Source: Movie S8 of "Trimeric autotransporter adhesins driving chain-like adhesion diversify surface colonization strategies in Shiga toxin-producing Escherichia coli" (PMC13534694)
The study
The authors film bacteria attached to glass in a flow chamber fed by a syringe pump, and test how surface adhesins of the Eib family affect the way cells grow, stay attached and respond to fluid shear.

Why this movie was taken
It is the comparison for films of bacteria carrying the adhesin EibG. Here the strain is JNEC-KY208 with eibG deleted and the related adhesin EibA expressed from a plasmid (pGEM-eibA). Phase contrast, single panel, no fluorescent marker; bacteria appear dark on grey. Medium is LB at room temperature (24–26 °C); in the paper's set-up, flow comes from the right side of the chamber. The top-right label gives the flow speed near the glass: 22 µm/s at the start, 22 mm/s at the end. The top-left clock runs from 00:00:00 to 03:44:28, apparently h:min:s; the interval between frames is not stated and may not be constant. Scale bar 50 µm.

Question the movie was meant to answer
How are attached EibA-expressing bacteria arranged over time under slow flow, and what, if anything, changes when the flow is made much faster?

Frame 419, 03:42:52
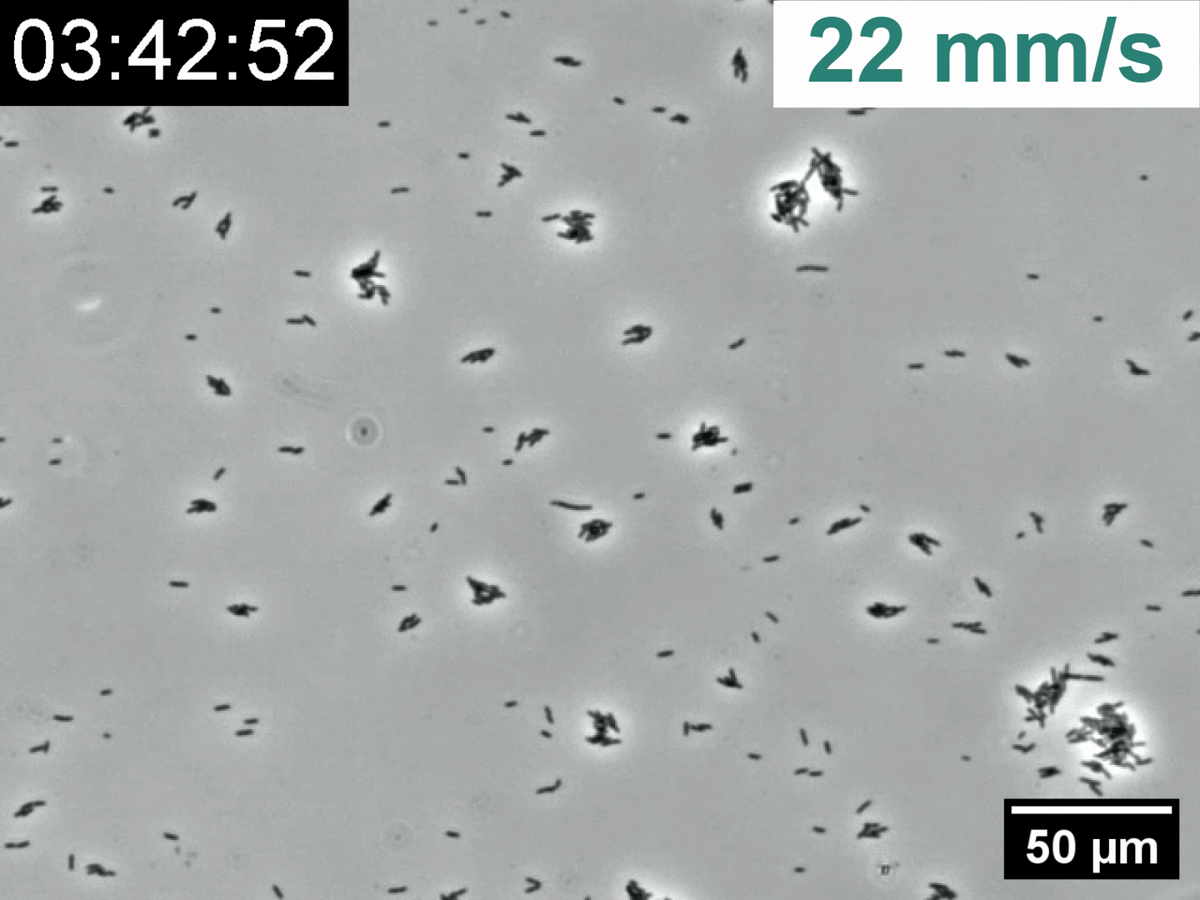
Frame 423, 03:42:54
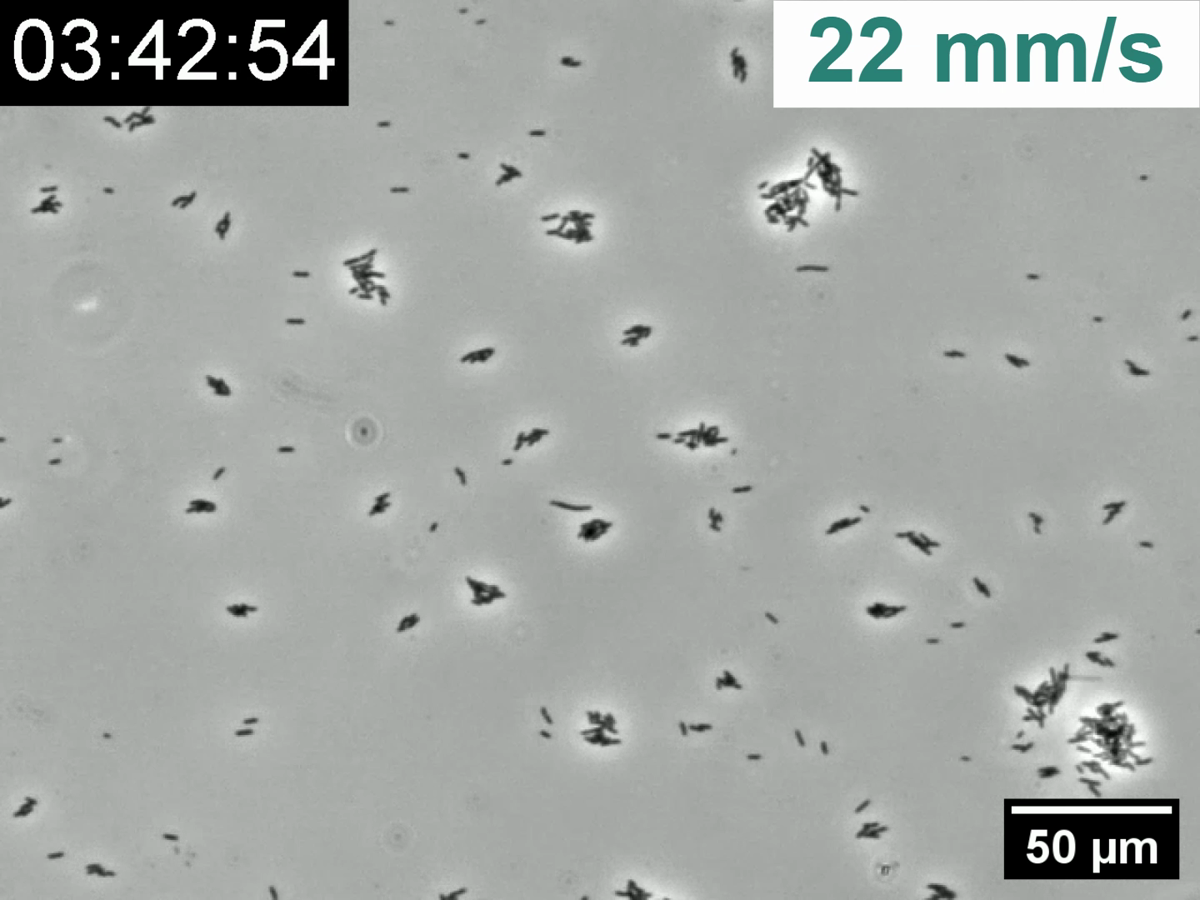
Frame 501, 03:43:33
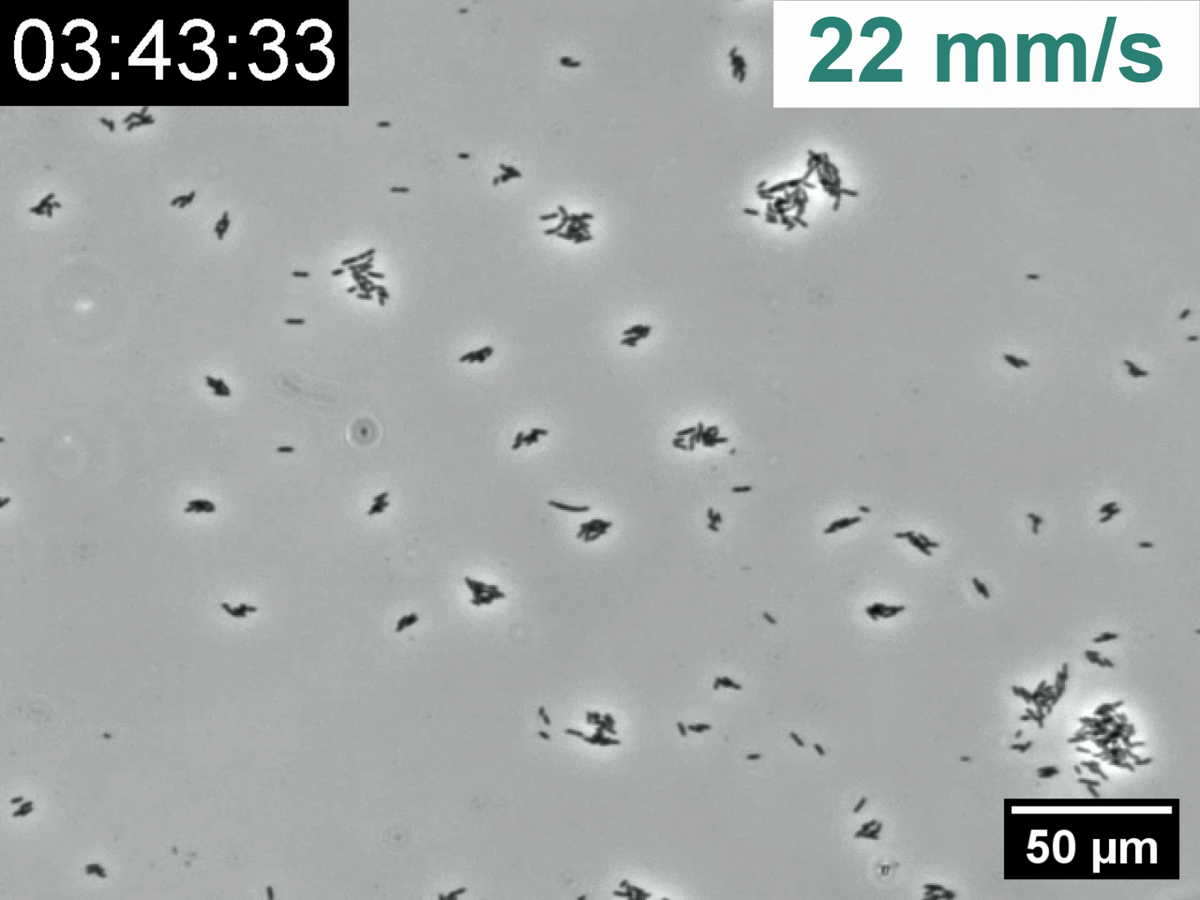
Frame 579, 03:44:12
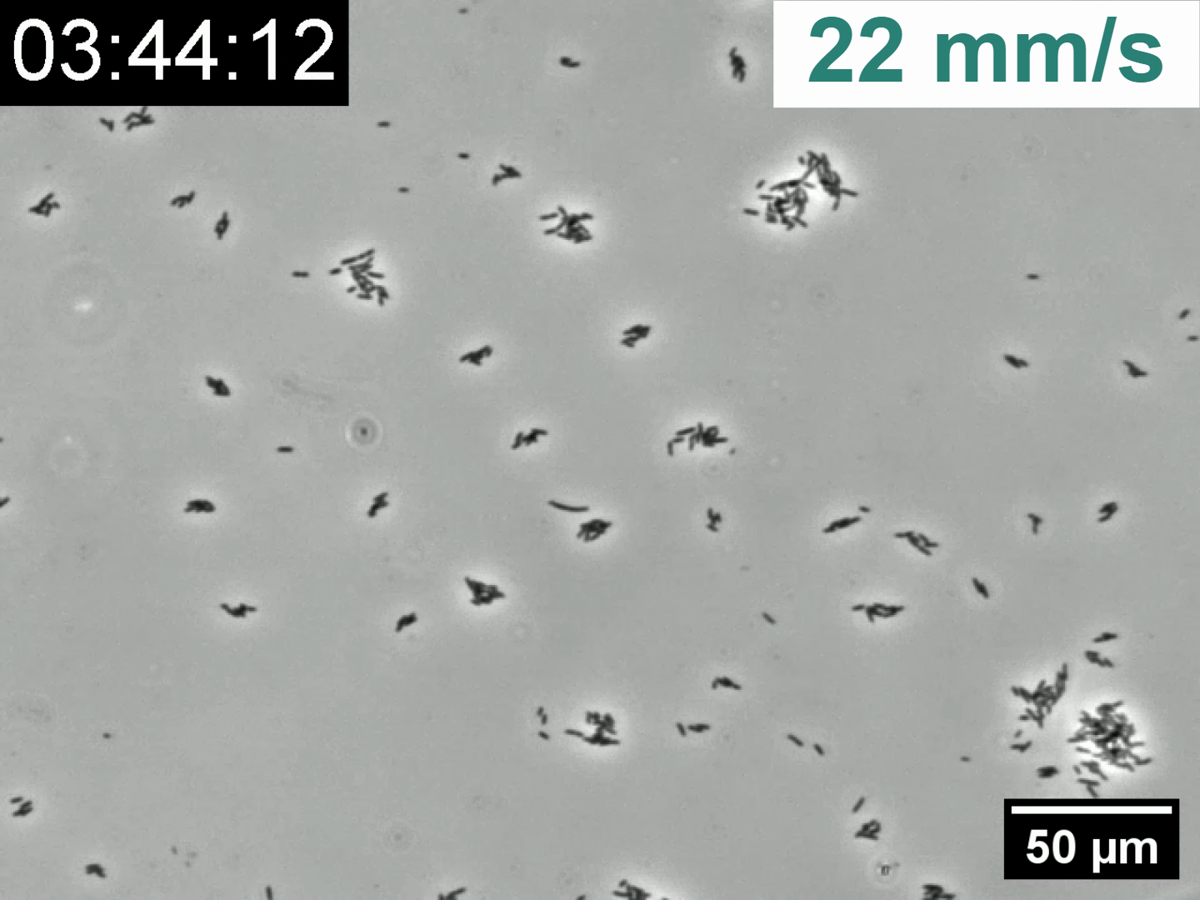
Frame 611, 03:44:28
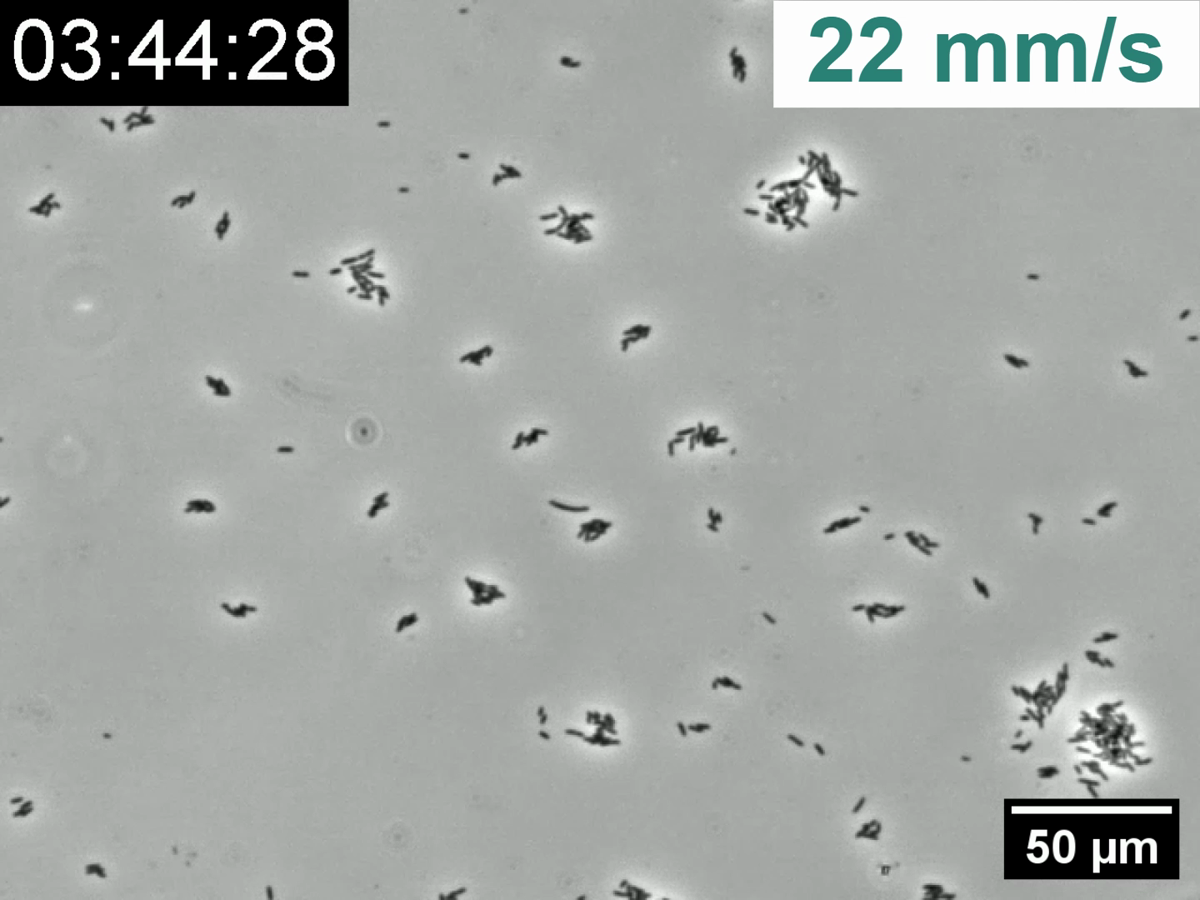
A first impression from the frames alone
A cell bound for only a few seconds survives the fast flow while a long-resident neighbour is removed. Seen: a cell lands at 03:42:46, is absent in frame 401 and present in frame 419, and remains to the last frame. The nearby rod that settled around 02:29 also stays. A rod a few micrometres away, in place since the start, appears as two pieces at 03:42:52 and is gone by 03:42:54. Established: many bacterial attachments strengthen with residence time. Inference: strong holding here may not need long maturation. It may depend on the individual cell, with arrivals from the stream carrying more or better adhesins, or on division weakening the resident. Not every arrival is strong: a rod first seen near 03:20 beside a compact group had shifted or been replaced by 03:42, and the rod there is lost early in the fast flow.

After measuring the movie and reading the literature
A just-landed bacterium withstands a thousandfold flow jump
One bacterium that had been on the glass for only about five seconds held on when the flow was made a thousand times faster, while an older dividing neighbour was swept off, but this is one cell, and scored by one rule newcomers (2 of 7) and residents (16 of 57) stayed in place equally often.

The event is real, but it is one cell. Tests that would settle its meaning are missing: survival against arrival age in many cells, and staining of the adhesin. The only group comparison this film allows came out flat.

A short rod is absent from open glass through frame 405, present in frame 407, and still until the flow rises about five seconds later. It lies across the flow. When the flow becomes a thousand times faster it turns slowly and stays to the last frame, as does a similar rod beside it that arrived at frame 225. A third rod close by, there from the first frame and lying along the flow, had become a constricted pair before the step; its halves part at frame 419 and are gone at 423. The image is steady at that time.

Of 57 small rods present since the start, 16 kept their place to the end and 31 lost it by frame 429. Seven cells arrived in slow flow and stayed until the step. By the same automatic rule 2 of 7 kept their place, the same fraction. By eye 4 of 7 are still attached, because two swung out of their original place; the residents were not rescored by eye, so 4 of 7 must not be set against 16 of 57. Three newcomers were lost at the step. Only one had a contact time of seconds; the others had about 20 minutes or more, except that the one near 03:20 may have been replaced later. The film shows neither that survival rises with age nor that it does not.

The simplest account is ordinary variation in grip between cells, with chance. Division may have helped remove the resident. Posture may matter (5 of 9 across the flow kept, 11 of 48 along it, p=0.10), but this was noticed afterwards. That newcomers carry more adhesin, or that EibA itself makes this bond, is untested.

The other films do not help: two have no fast step, and the two EibG films with one gave no usable arrival. The passages read in the source paper treat clumps and single cells, not arrival age. Its figure images, including Fig. 3G of this experiment, were not available, and MOESM12 was not opened; no calls remain. The nearest paper I opened, on the related adhesin AtaA, describes clumps captured from flow; another finds single E. coli easier to lose than clustered ones. What is left as new is one cell holding after five seconds.

A decisive experiment would step the flow after waits of seconds to hours and score every cell by one rule that allows pivoting.

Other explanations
1. Chance alone (part of the 65% above): with about 28% of small rods keeping their place, one held newcomer beside one lost resident is unremarkable. FOR: checks. AGAINST: nothing measured.
2. Division weakens residents. FOR: the lost rod was constricted before the step and parted at it (1 of 1). AGAINST: short rods with no visible division were also lost; survival by division state was not counted. About 15% as a contribution to this pair.
3. Posture or contact geometry rather than age. FOR: residents across the flow 5/9 kept, aligned 11/48. AGAINST: Fisher p=0.10, noticed afterwards; angle of end-on cells is unreliable. About 10%.
4. Newcomers carry more or better adhesin. FOR: they passed a capture test in slow flow. AGAINST: 2/7 against 16/57 by one rule; no stain. About 5%.
5. Local shelter by the neighbouring rod or upstream aggregates. FOR: aggregates lie to the right, upstream. AGAINST: the lost resident was a few micrometres away. About 5%.
6. Splice, focus or drift artefact: excluded for this event by checks.

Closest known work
Nearest opened: PMC5974025 (passages): Acinetobacter Tol 5 with the trimeric autotransporter AtaA in laminar flow. Same: adhesin family, capture from flow. Different: clumps rather than single cells attach, shear of a few mN per square metre, no step on newcomers seen in the passages. PMC13534694 (source, passages): same film; clumps against single cells, no arrival age. PMC4604555 (passages): E. coli on PET; single cells detach more than clustered ones; each surface imaged once and discarded, no flow step in the passages. Abstracts only, not opened: PMC7004390 (E. coli with Dr adhesin, almost irreversible binding to host cells or collagen under raised shear), PMC11263347 (heterogeneous adhesion of E. coli under flow), PMC6737243 (S. mutans adhesion forces). What is left as new: one EibA-strain cell holding after about 5 s. Searches in checks returned no direct test of survival against arrival age; they cover open papers by title and abstract only.

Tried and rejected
Went against the reading: newcomers 2/7 against residents 16/57 by one rule, so no advantage; 3 of 7 newcomers lost at the step, including two that had been there about 20 min; 0 usable arrivals in two other films with a step.
Rejected: newcomers hold better, 4/7 by eye against 16/57 automatic, p=0.19, because the two groups were scored differently. Cells across the flow hold better: p=0.10 in residents; pooled p=0.002 discarded because it mixes scoring rules, was chosen after looking, and counts one cell that looks end-on and lies along the flow after the step.
Limits: the automatic rule calls pivoted but attached cells lost, so 16/57 is a lower bound for residents. x73 y861 is a cell moving off a compact group, not an arrival; x1025 y747 and x1143 y760, beside existing cells, were not counted. Post-step 'arrivals' in a check were left out, unverified.

